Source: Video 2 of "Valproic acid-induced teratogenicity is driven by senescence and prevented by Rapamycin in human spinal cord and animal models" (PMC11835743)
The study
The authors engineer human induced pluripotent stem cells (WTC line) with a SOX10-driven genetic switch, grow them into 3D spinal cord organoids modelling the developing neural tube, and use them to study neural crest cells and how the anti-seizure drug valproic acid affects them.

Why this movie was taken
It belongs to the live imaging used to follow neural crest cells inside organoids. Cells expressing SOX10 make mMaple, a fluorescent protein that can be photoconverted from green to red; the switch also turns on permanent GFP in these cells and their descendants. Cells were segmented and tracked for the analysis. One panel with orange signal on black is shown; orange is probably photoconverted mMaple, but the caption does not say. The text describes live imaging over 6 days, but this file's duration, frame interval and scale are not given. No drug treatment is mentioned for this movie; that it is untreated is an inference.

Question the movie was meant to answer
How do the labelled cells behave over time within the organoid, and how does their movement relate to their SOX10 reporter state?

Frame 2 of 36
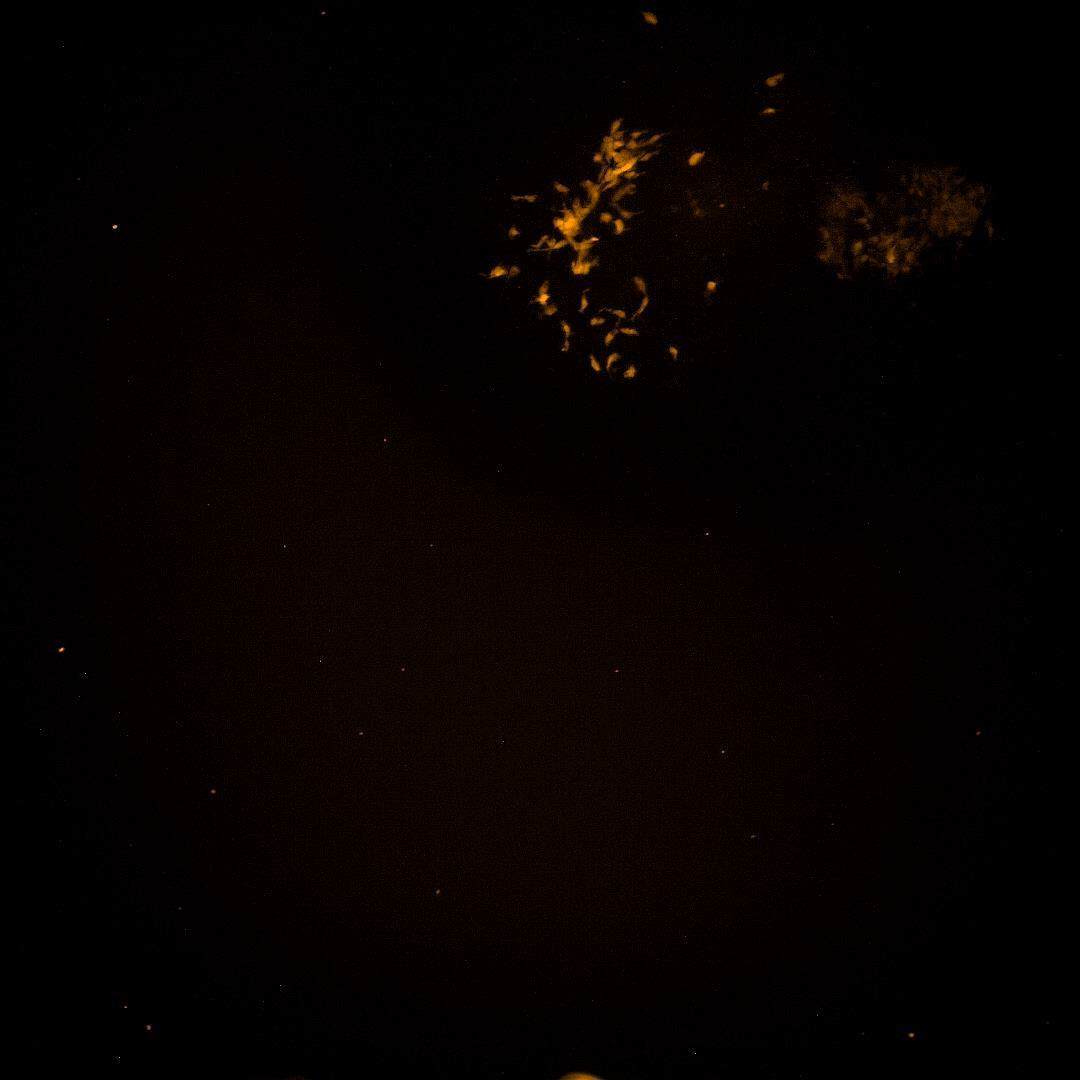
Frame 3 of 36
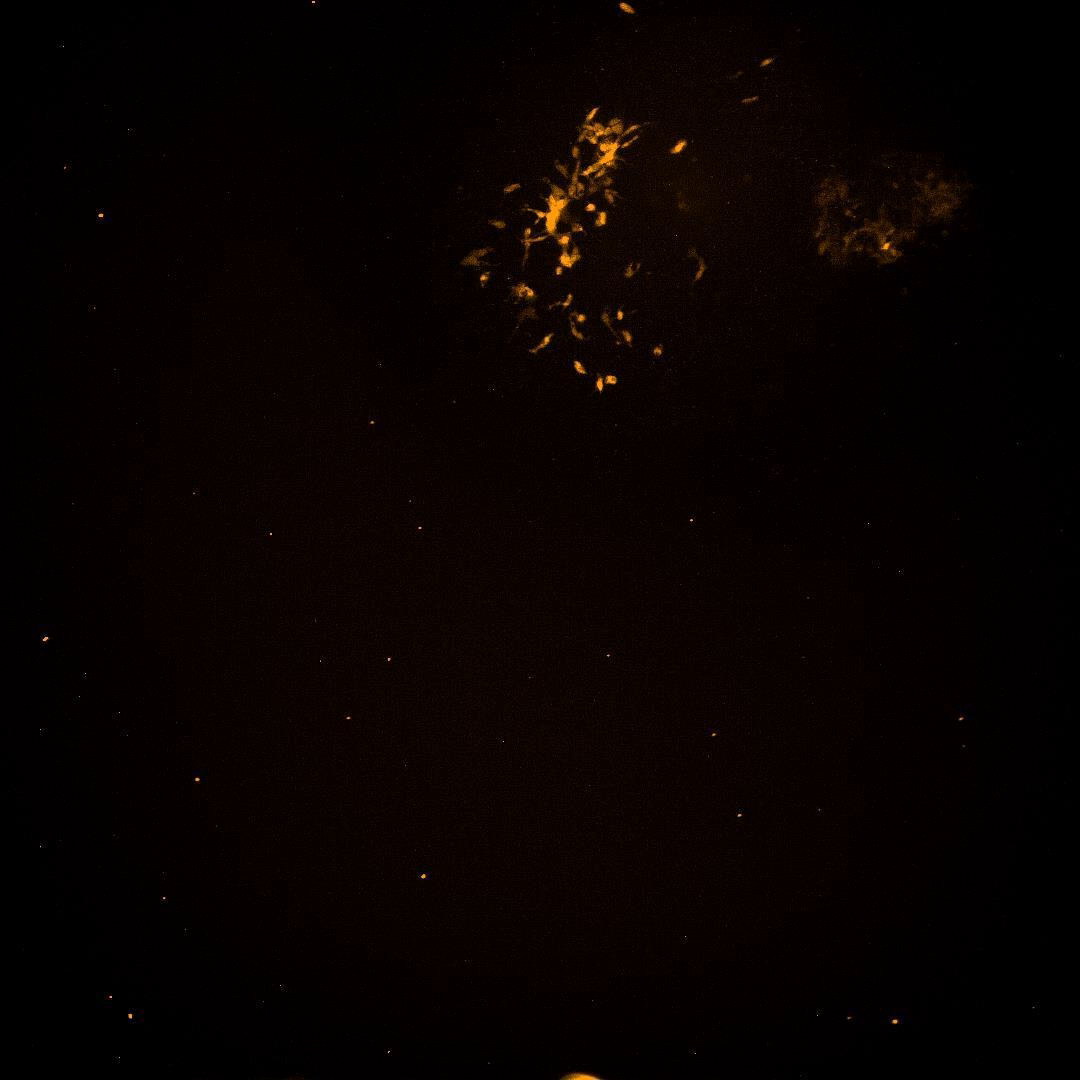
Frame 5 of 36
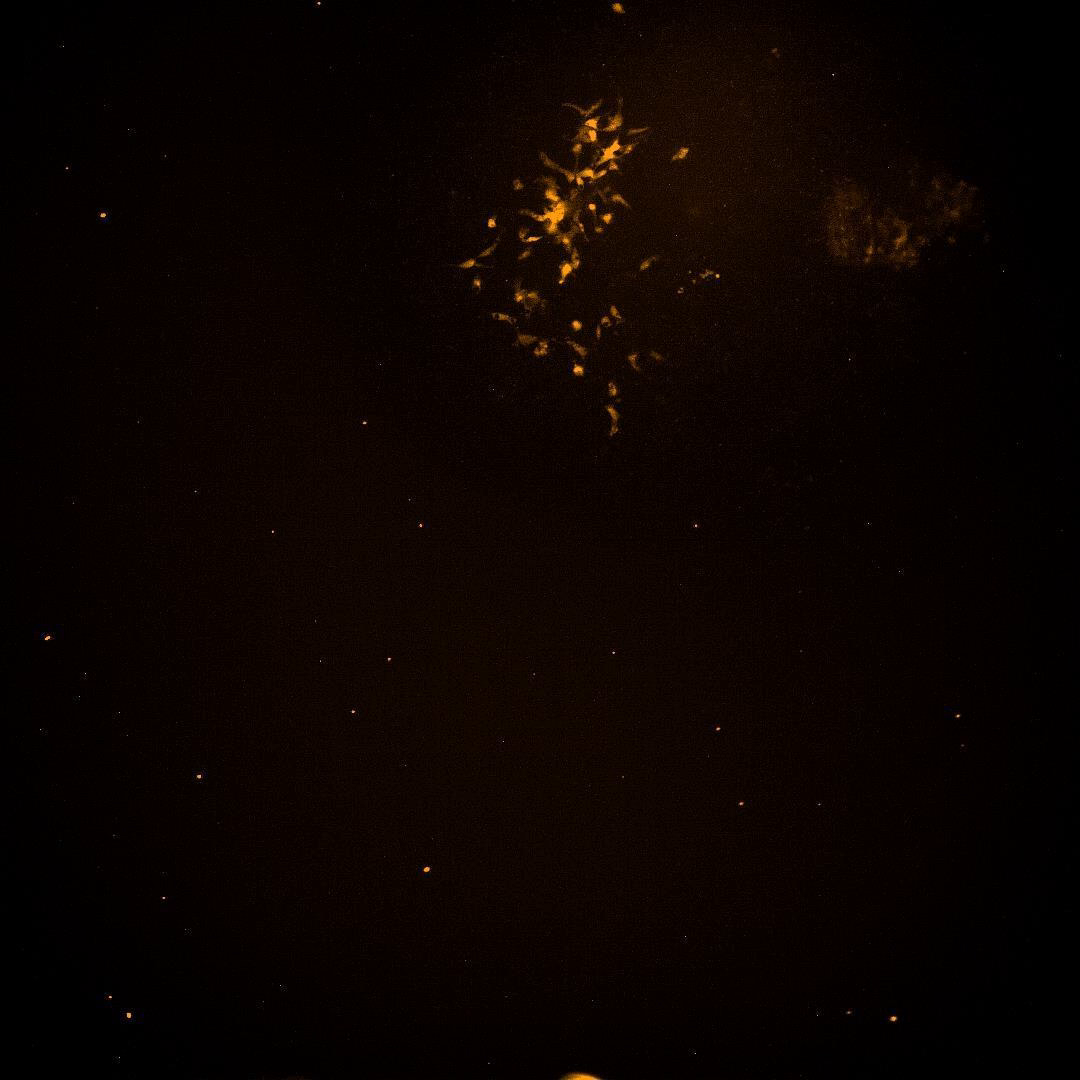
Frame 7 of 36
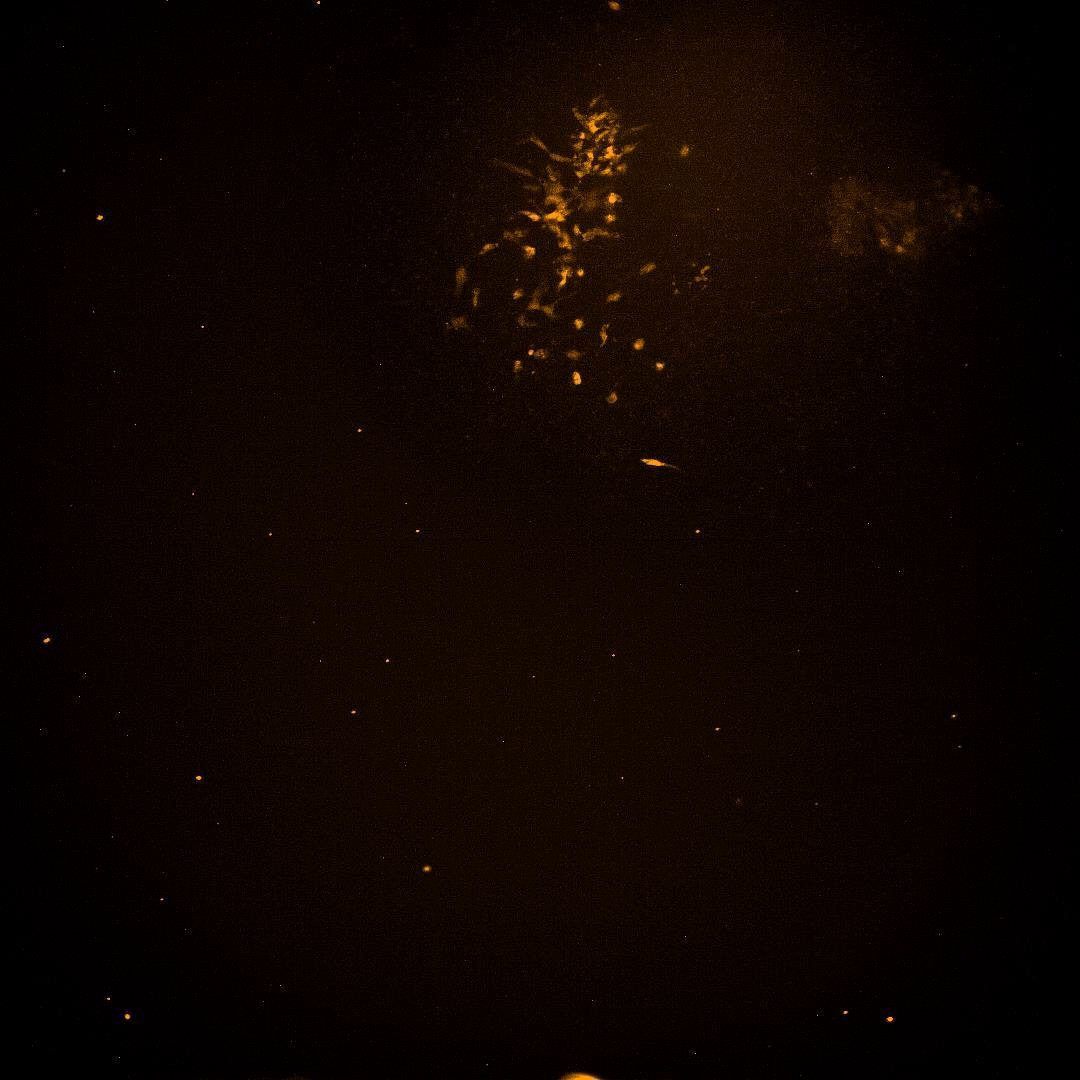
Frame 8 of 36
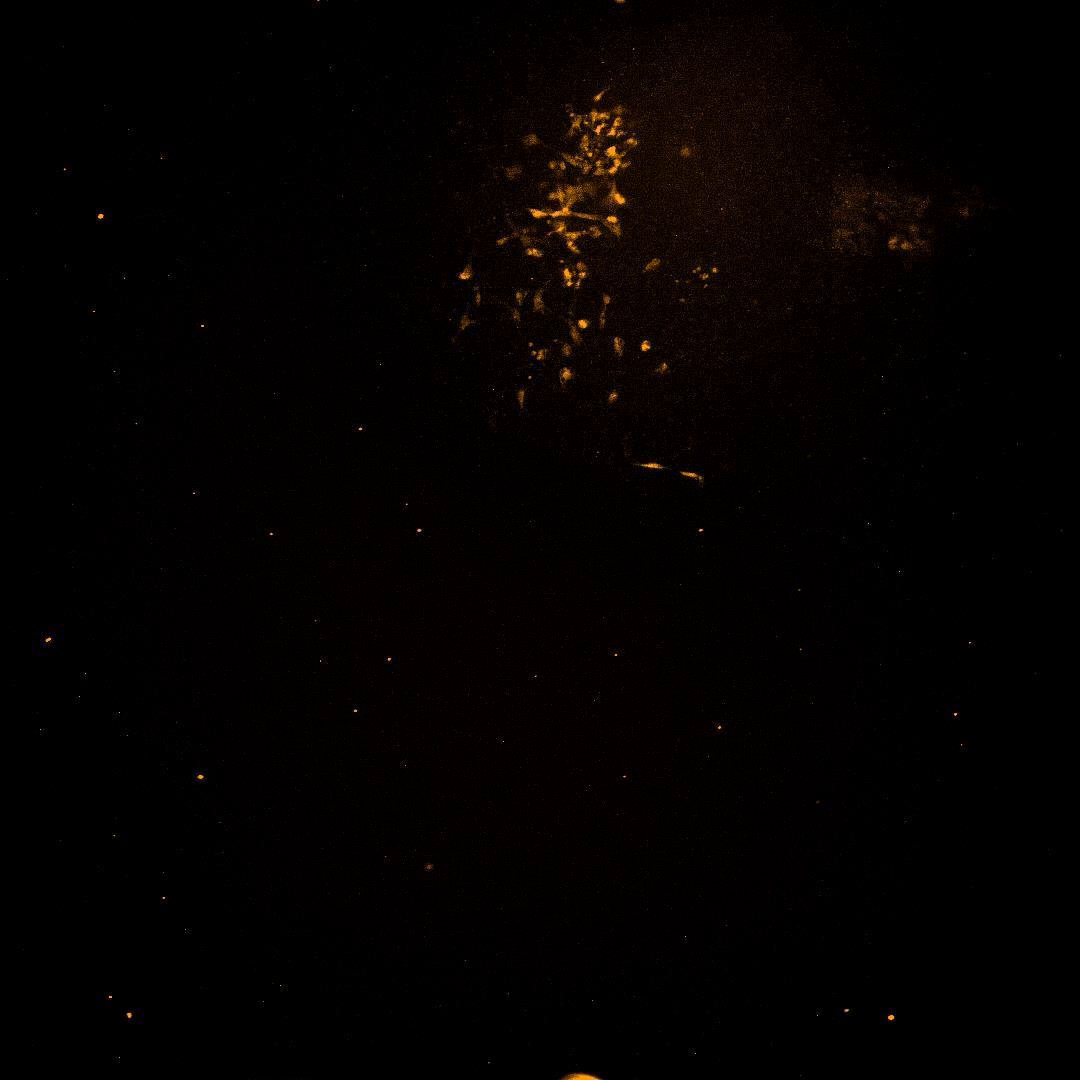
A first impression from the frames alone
The second group loses converted mMaple for good while the cord regains it and dead-looking fragments keep it. Seen: the second group is broad and hazy in frames 2-7, is reduced to a few compact spots by frames 13-18, and is almost gone by 24-25. The cord brightens at frames 1 and 25 (the starts of runs two and three). Small round bodies left near the group after the apparent cell death still carry signal in many later frames. They act as a rough nearby control: converted protein is not simply bleached everywhere on this side. The notes report that the companion recording still shows the group. Inference: living cells there may have shut down SOX10 and diluted or degraded their mMaple while keeping permanent GFP, a possible exit from the crest state in one region. Uneven converting light is the main rival.

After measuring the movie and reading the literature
One crest-cell group's orange SOX10 reporter fades
In one human spinal-cord organoid, a separate cluster of crest-derived cells kept its permanent green label while its weak orange SOX10 reporter faded over about two days and the main cell field kept its own; the authors had already plotted this, and a darkened display hides whether the loss later became complete.

What counts against the claim comes first. The movie was darkened as it went on: fixed dim specks (42) disappear from t14, while bright ones (38) persist. The second group was weak from the start, so its final darkness cannot be taken as total loss. SOX10 protein, unconverted mMaple and the conversion light were not shown, and there is one organoid.

The clock also needs fixing. Matching to the GFP movie places file frame 1 at t13 and file frame 14 at t24. The paper's panels imply about 4 h per frame.

In corrected order the early fading is sound. Over t1-t12 the group's orange per unit GFP falls from 0.48 to 0.18, and orange-positive objects go from 21 of 33 to 8 of 41, with GFP held. The cord goes from 46 of 76 to 60 of 81. Dust specks do not fade then, and orange was already falling at t1-t6 as background rose unclipped. It is not leaked GFP, since GFP-only cord objects show no orange.

Later numbers, 0 of 33 at t24 and 0 of 27 at t25, agree in direction but are confounded by clipping. They exclude cord-like signal, not a return to the group's own weak level. The cord regains orange at t13 and t25. The group's brightest pixels rose at t13, but the number of orange objects did not (8 of 41 to 7 of 34). A third group, farther from the cord, lit in 13 of 13 objects at t25, so the light covered a wide area; whether it covered the second group evenly is unknown.

The fragments are a poor control: they lie beside the cord, carry both colours until about t21-23, and may autofluoresce. The third group's orange vanished within two frames while GFP stayed, so orange loss need not mean SOX10 loss.

I judge reporter shut-off with lineage label kept the likeliest cause of the early fall (0.55). The source paper already holds the essentials: it names separate mMaple-positive and -negative groups, draws this cluster as GFP-only, shows it dim at the start and dark at the end, and plots its early signal disappearing in SFig3g. It does not describe the time course. The nearest independent paper, PMC5249153, reports SOX10 reporter loss in human crest cells within 24-48 h in 2D. What remains is a half-time in one cluster. Interest is low.

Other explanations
1. Display clipping (0.15 as cause of the early fall; likely a large part of the fall after t13). For: dim specks vanish at t14; subtracting 50 levels from t1 alone takes the group's ratio 0.48 to 0.18 and the cord's 1.44 to 1.13. Against, early only: orange fell 34 to 23 at t1-t6 as haze rose unclipped, and specks held to t12.
2. Uneven or failed conversion light (0.12). For: no light map; no increase in object count at t13; steps only every 12 frames although the legend says every 24 h. Against: brightest pixels rose at t13; third group, about 470 px from the cord, lit 13 of 13 at t25. It cannot by itself explain an early fall of already converted signal.
3. Focus, depth or compaction (0.10). For: orange hazy, cluster changes shape. Against: GFP in the cluster is sharp in matching frames.
4. Selective bleaching or dark-state switching (0.08). For: third group's fast fade; red mMaple switches reversibly. Against: cord and fragments did not fade at t1-t12. Fragments are a weak control, since debris may autofluoresce.
5. GFP bleed-through or redding: unlikely.

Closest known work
PMC11835743 (source; opened): same organoid and cluster, called mMaple-negative and its early signal plotted in SFig3g. Differs only in giving no kinetics or wording for the loss.
PMC5249153 (opened, passages): nearest independent paper. SOX10-Nano-lantern human iPS crest cells lose the reporter over 24-48 h and with passage. Same: reporter loss in human crest cells within days. Differs: 2D, purified cells, no permanent lineage label, no cluster.
PMC3519878 (opened, passages): mMaple red state switches reversibly; bears on rival 4.
PMC4493561 (abstract opening only): green-to-red conversion of GFP.
PMC2989948 (abstract opening only): Sox10-Venus mouse.
Left as new: only the half-time estimate in one cluster.

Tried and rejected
File order as time: rejected. Bleed-through: rejected with GFP-only cord objects. Stitching edge: not supported; several, not all, edges fall on multiples of 8 or 16, fitting compression blocks. Clipping as sole cause: rejected for t1-t12, not for t14 on. 'Second group responded at t13': kept only for its brightest pixels, since the object count did not rise. Fragments as a nearby control: rejected. Late regain at t36: mostly a separate GFP+ object. Conversion every 6 frames: no cord step at t7, t19, t31.

